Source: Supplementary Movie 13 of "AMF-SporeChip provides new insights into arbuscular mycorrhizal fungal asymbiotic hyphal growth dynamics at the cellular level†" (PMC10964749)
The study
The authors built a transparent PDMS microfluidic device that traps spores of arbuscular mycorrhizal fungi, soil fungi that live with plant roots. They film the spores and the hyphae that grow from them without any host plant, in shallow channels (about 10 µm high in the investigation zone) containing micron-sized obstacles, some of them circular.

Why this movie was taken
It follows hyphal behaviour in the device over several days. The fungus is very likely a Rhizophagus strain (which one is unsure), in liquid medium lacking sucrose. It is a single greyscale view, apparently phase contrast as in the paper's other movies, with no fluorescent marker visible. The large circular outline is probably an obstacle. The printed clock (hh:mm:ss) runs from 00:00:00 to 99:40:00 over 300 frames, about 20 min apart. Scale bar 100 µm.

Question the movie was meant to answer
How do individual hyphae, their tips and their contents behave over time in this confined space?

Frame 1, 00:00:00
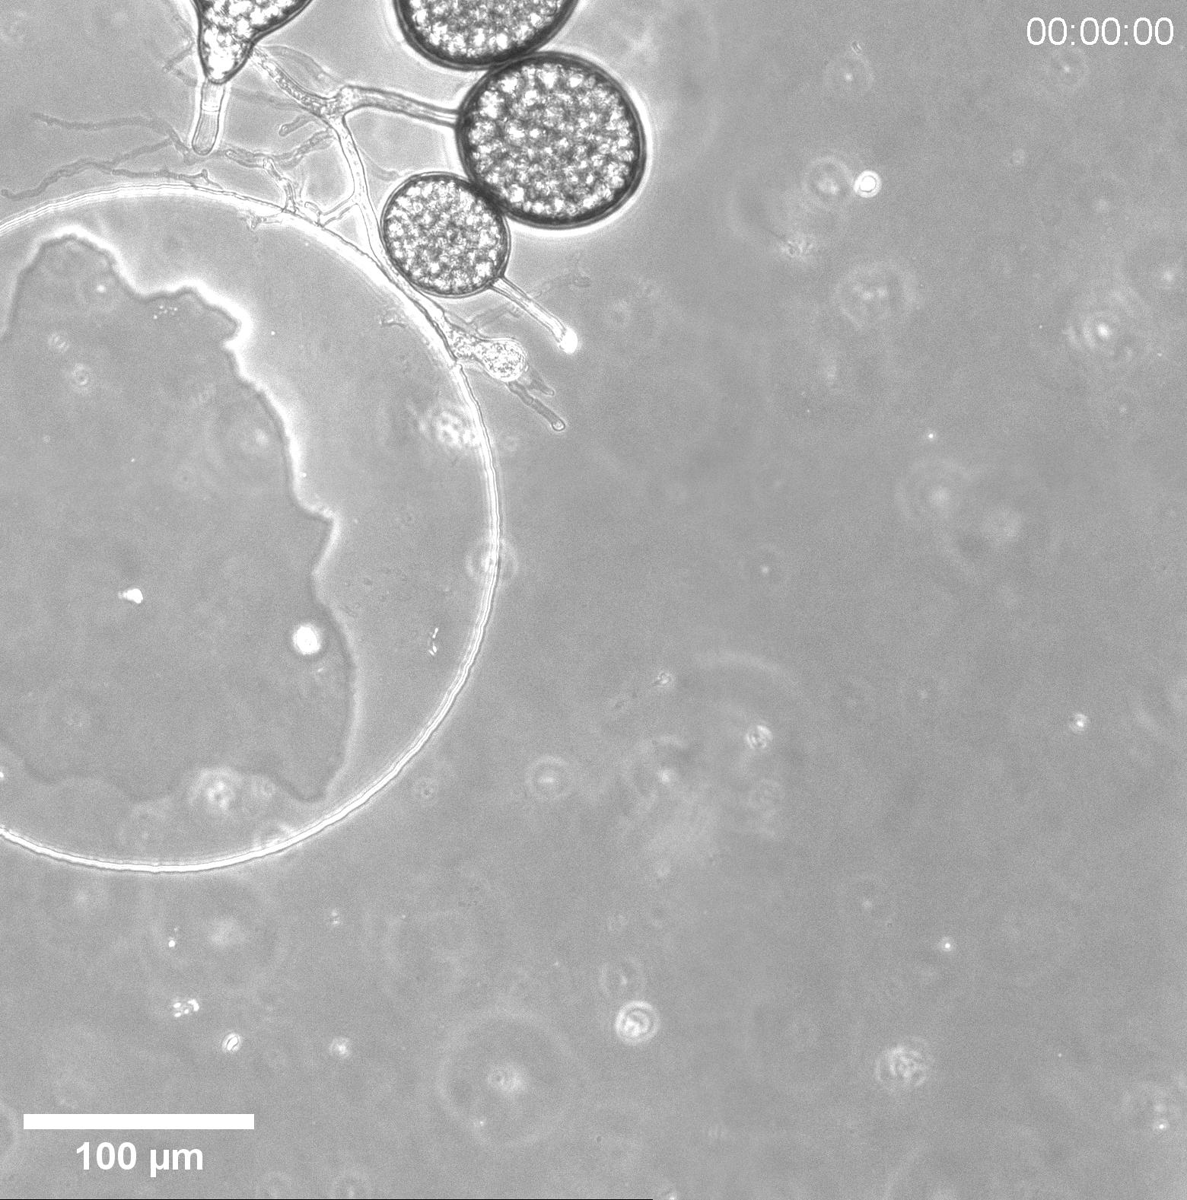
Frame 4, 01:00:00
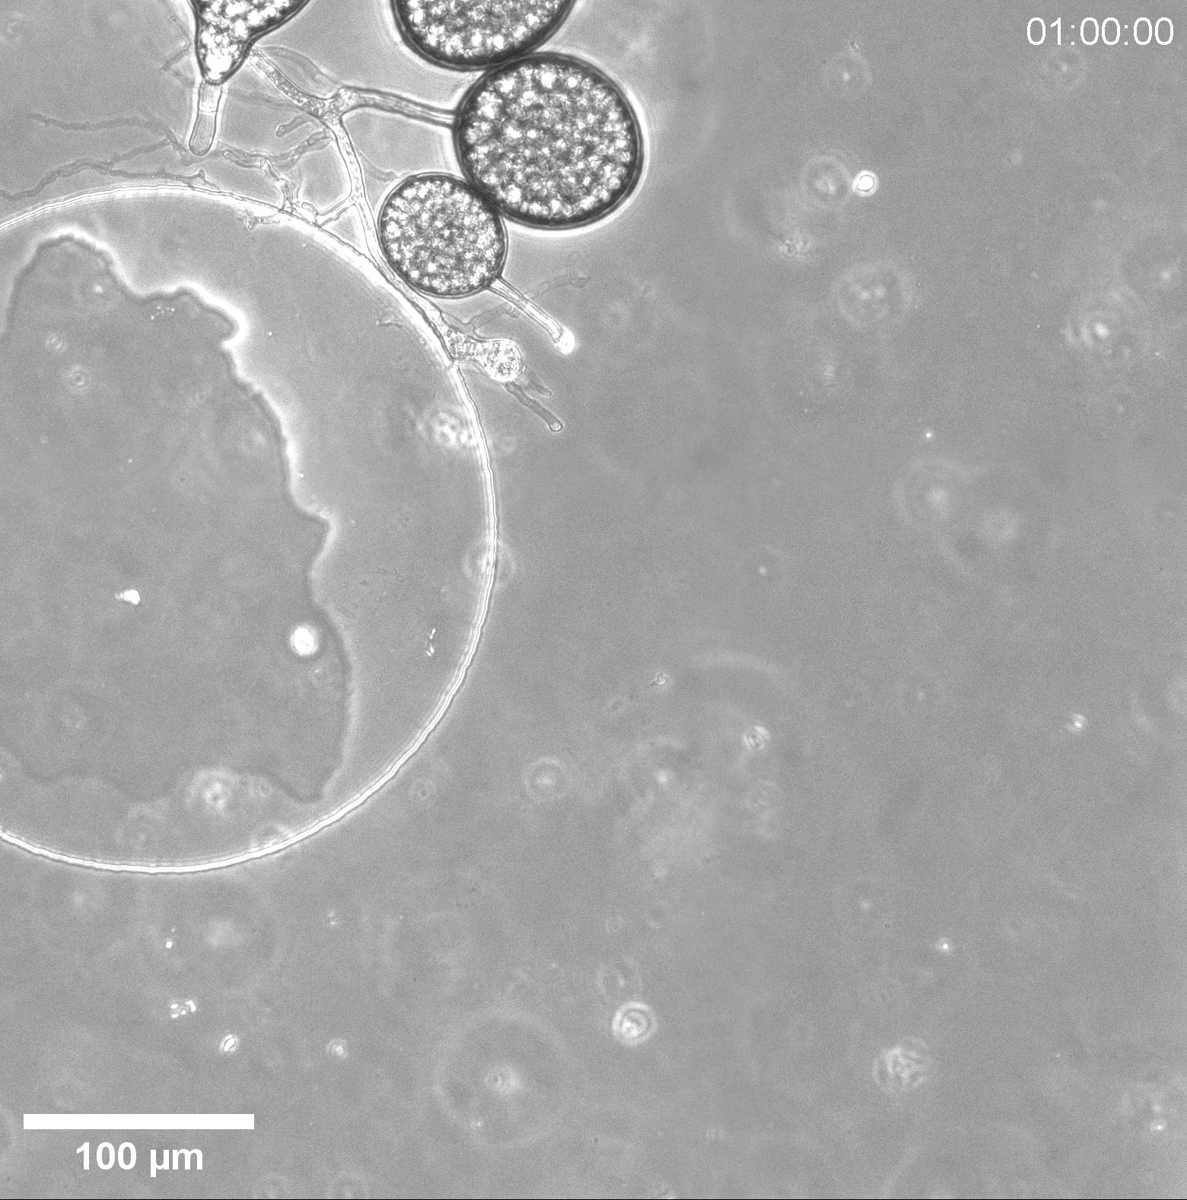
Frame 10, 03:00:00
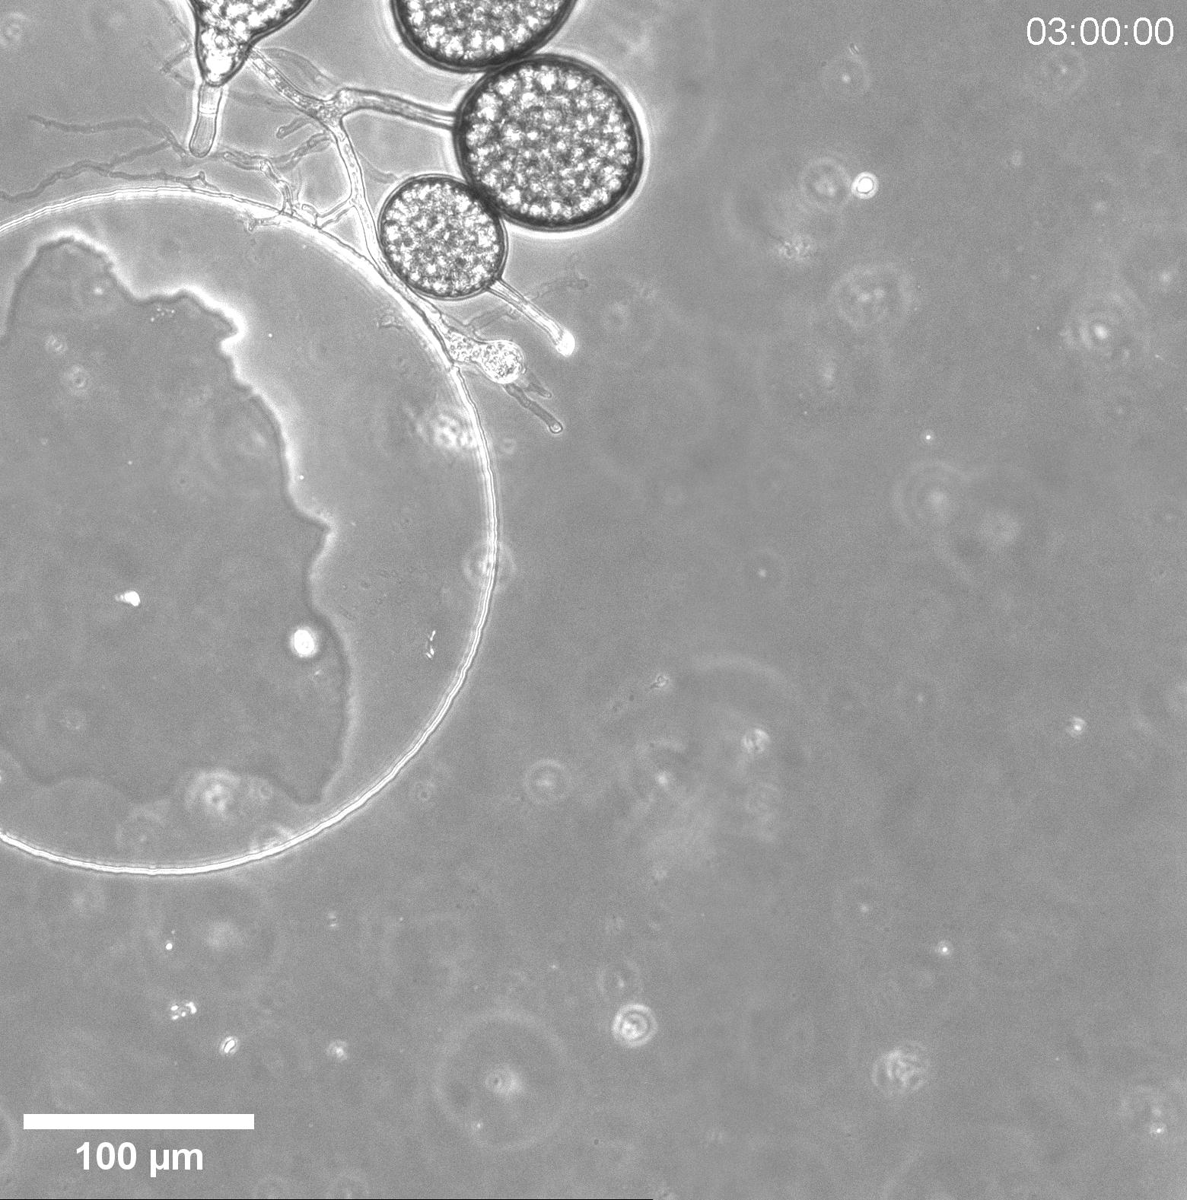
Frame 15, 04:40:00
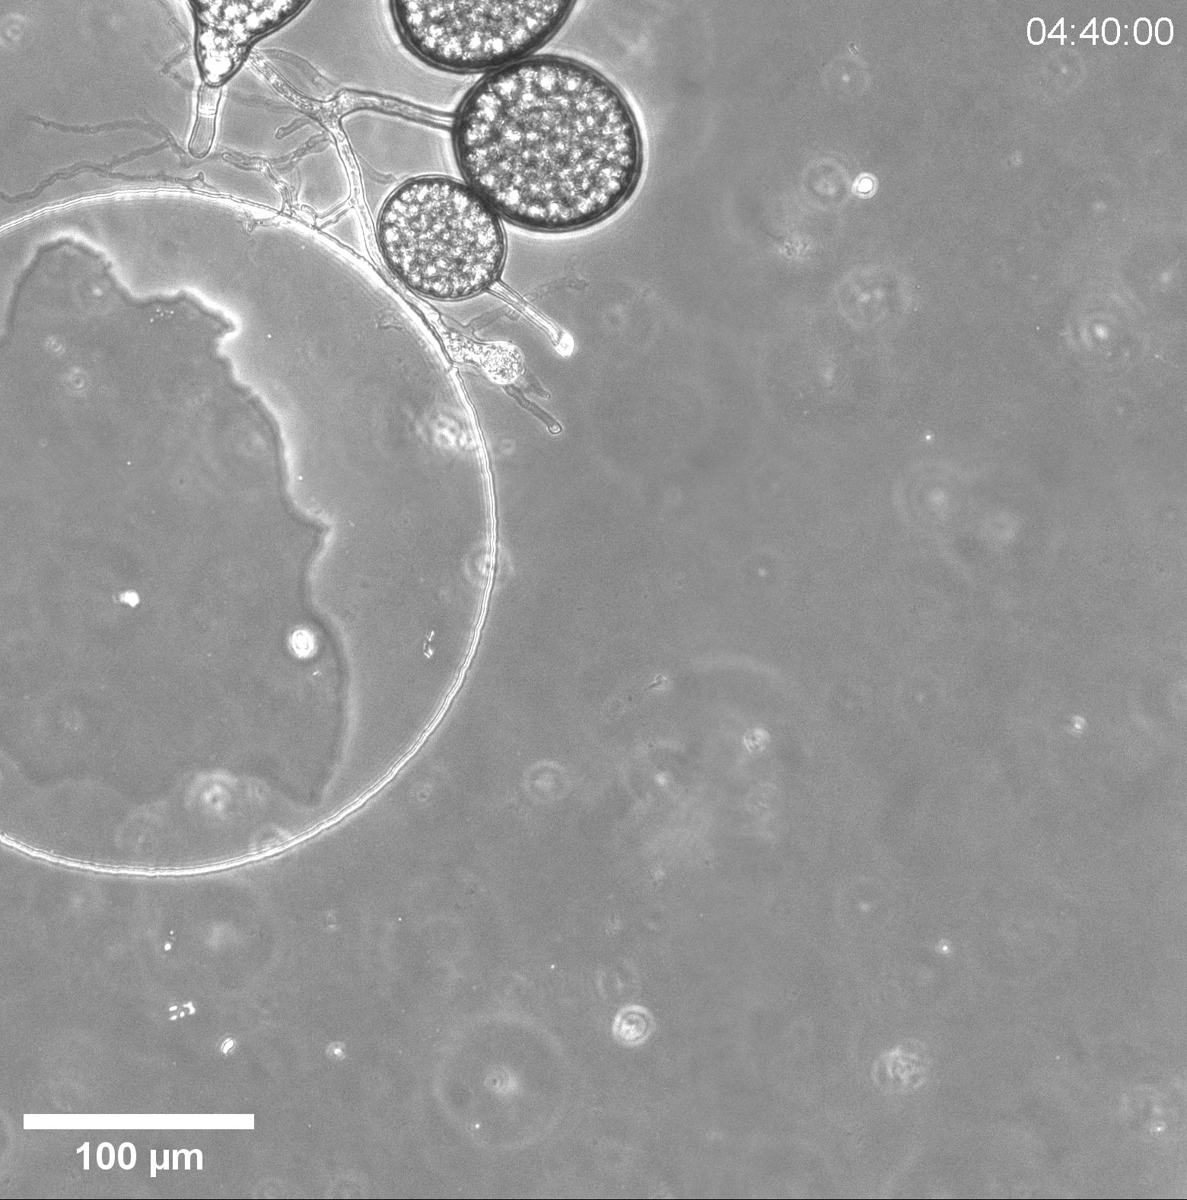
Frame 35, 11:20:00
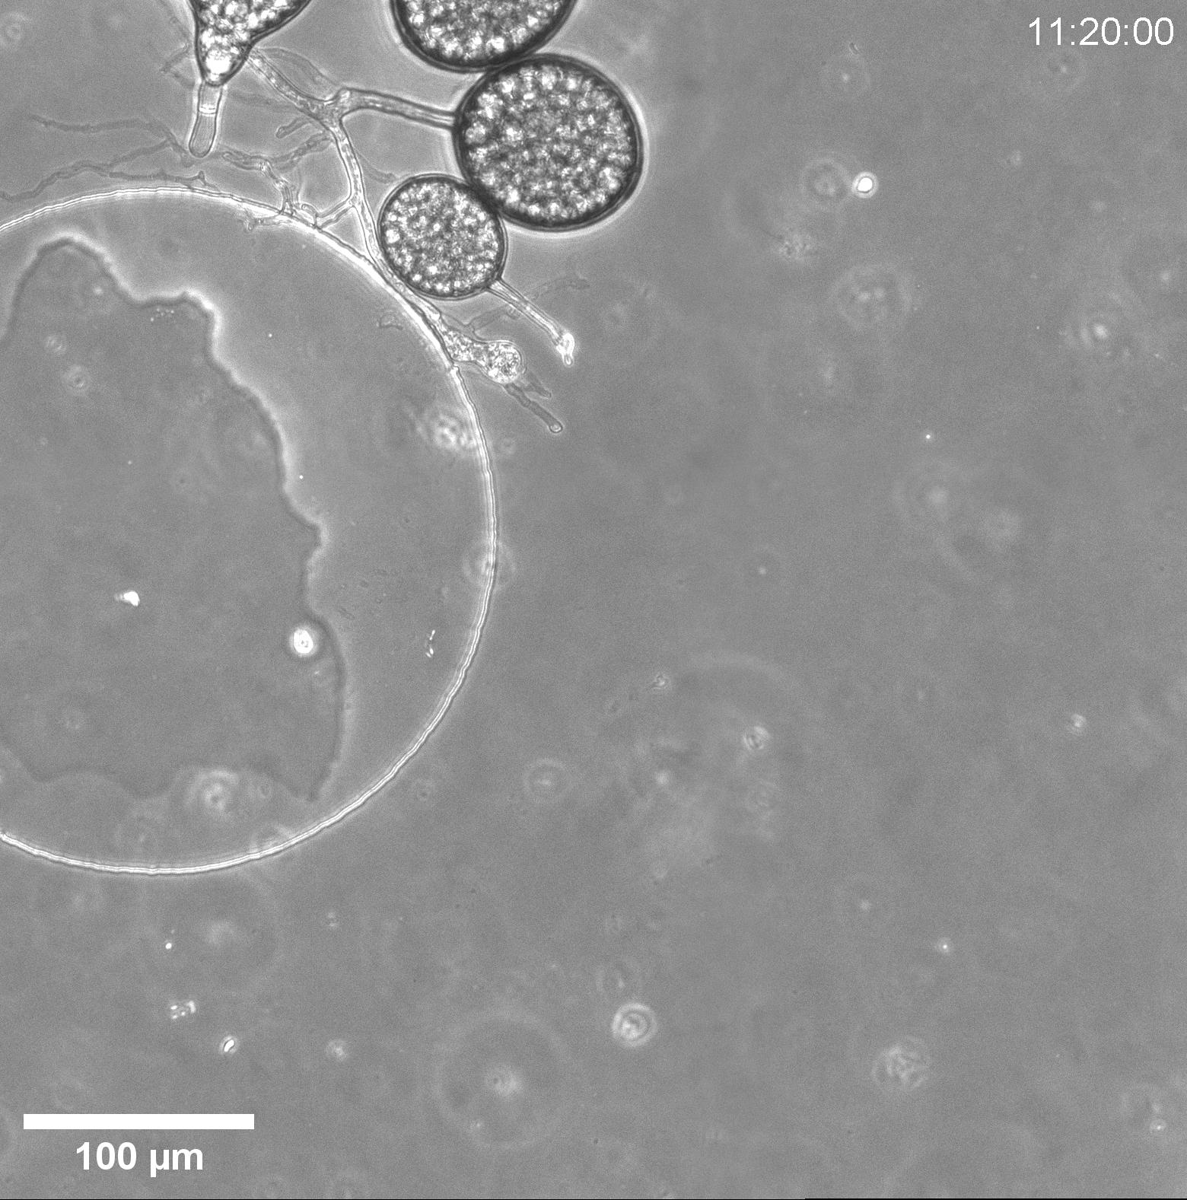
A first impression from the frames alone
Mobile granular contents inside a fixed old wall for nearly 100 h: possible resident of dead mycelium. Seen: the wall outline stays essentially fixed while the contents rearrange between sampled frames. They draw apart into two masses joined by a waist near frames 116-154, then spread back into the neck by about frame 208 and are still moving late on. No tube emerges from it and it does not fill like a spore. Established: spores and hyphae of these fungi can be colonised by other microbes, and stranded protoplasts can round up inside old hyphae. Inference: continual reshaping without growth suits an amoeboid or other soft-bodied cell living inside the old wall, or stranded fungal protoplasm that stays alive for days. An inhabitant would mean the preparation is not a single-organism system.

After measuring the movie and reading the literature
Moving contents in one swelling, probably fungal
In one swelling in one movie, granular contents keep rearranging inside a fixed outline for about 100 hours; it appears to sit on the end of a hypha with moving contents of its own, so it is most simply the fungus's own cytoplasm and not a microbe living in a dead shell, though nothing in the film identifies the contents.

What cannot be settled here comes first: no stain or sequence identifies the contents, and 20-minute frames at 0.45 NA cannot separate Brownian motion from streaming or show organelles or pseudopods. The direct test of open continuity with the neighbouring hypha gave mixed results.

Seen, in one swelling of one movie: the contents do rearrange inside an outline that looks fixed. The bulb keeps only 0.65 of its pattern over 20 min, against 0.91-0.96 in two spores, 0.97 in an empty hypha and 0.98 at the obstacle edge in the same field. It tops the difference map in 4 of 4 windows, to the end. A compact neck mass with a waist is clear from about frame 116, but the separation rises and falls throughout, so this is fluctuation and not one split and re-merge. Wall width could not be measured reliably because of a focus change near frame 75.

The step to an inhabitant of dead mycelium is not supported. The swelling appears to end a trunk hypha that runs along the obstacle to a Y-junction near the big spore. Early in the film a strand of activity runs up that trunk, whose interior shimmers four to six times more than a remnant for the first 26 h. So the adjoining mycelium was not simply dead.

Several results weaken full continuity. Later the trunk is only 1.6-3.4 times the remnant. The kymograph line leaves the lumen along part of the trunk. The trunk-bulb correlation (0.59) rests on one step that coincides with the focus change, the bulb's own speckle does not drop then, the segment above the neck rises, and after frame 100 the correlation is 0.08. A septum may therefore isolate the swelling. Its contents would still be fungal.

Elsewhere, a growing bulge that the authors call a forming spore churns at least as much (Movie 5, same strain, 0.29), partly from growth, while a thin-walled granular spore of another species is static (Movie 4, 0.97): 1 of 2. Churning is thus compatible with fungal cytoplasm, though not shown to be general.

The paper uses this movie for a 'frozen' hypha, reports asymbiotic spore formation elsewhere and handled in vitro cultures aseptically. Continuous, bidirectionally flowing cytoplasm is established for Rhizophagus (PMC11882455). I put fungal contents at about 90%. What remains mildly unusual is 100 h of motion without growth, in a single case. Fast imaging and a membrane/DNA stain would settle it.

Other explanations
1) Fungal protoplasm isolated by a septum: about 25%, counted within the 90% above. For: no trunk-bulb covariation after frame 100; a narrow bright point above the neck; gradual septation is documented in the source. Against: activity strand early on. Would still be the same fungus. 2) Amoeboid or other soft-bodied inhabitant: about 4%. For: reshaping without growth; uncoupled from the trunk late. Against: no separate cell outline, pseudopod or contractile vacuole seen (resolution poor, so weak); no exit or division; lumen filled from frame 1; in vitro root-organ culture and aseptic handling. 3) Brownian debris or bacteria in a dead compartment: about 5%. For: 20-min sampling cannot tell it from transport. Against: contents gather into compact masses and spread again. 4) Focus jitter or registration artefact as the whole cause: under 1%; remnant, rim and spores in the same field stay at 0.91-0.98, although focus shifts near frame 75 and brightness near frame 195.

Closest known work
PMC10964749 (source, opened in part): nearest. Same strain and device; reports an asymbiotic bulge becoming a spore (Movie S5) and shifting contents. Differs: that bulge grows over 30 h, this one keeps its outline for 100 h and is not described. PMC11882455 (opened, passages): Rhizophagus networks are one continuous cytoplasm with simultaneous bidirectional flow in most of 1,600 videos. Differs: symbiotic networks, 20-60 s videos, hyphae and not swellings. PMC8755765 (listing only, not opened): asymbiotic secondary spores of R. clarus. Searches for inhabitants of AMF spores or hyphae found no matching case, which is weak evidence given title/abstract search. Left as new: only the duration of motion without growth, n=1.

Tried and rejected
Automated wall width: rejected, follows focus/contrast change and a new hypha. Whole-trunk 2D correlation: dominated by static walls, replaced by line speckle. Single split and re-merge: rejected. Shared slow-down of trunk and swelling near frame 80: claimed in my first draft, withdrawn, because bulb line speckle did not fall, the trunk segment above the neck rose, and focus changed at the same time. Trunk-bulb coupling after frame 100: none. Churning as a general state of young swellings: withdrawn, 1 of 2. A check's script stopped on an index error before the rim and background points; those figures come from checks. Not run: seconds-scale motion, staining, sequencing (impossible from this file).

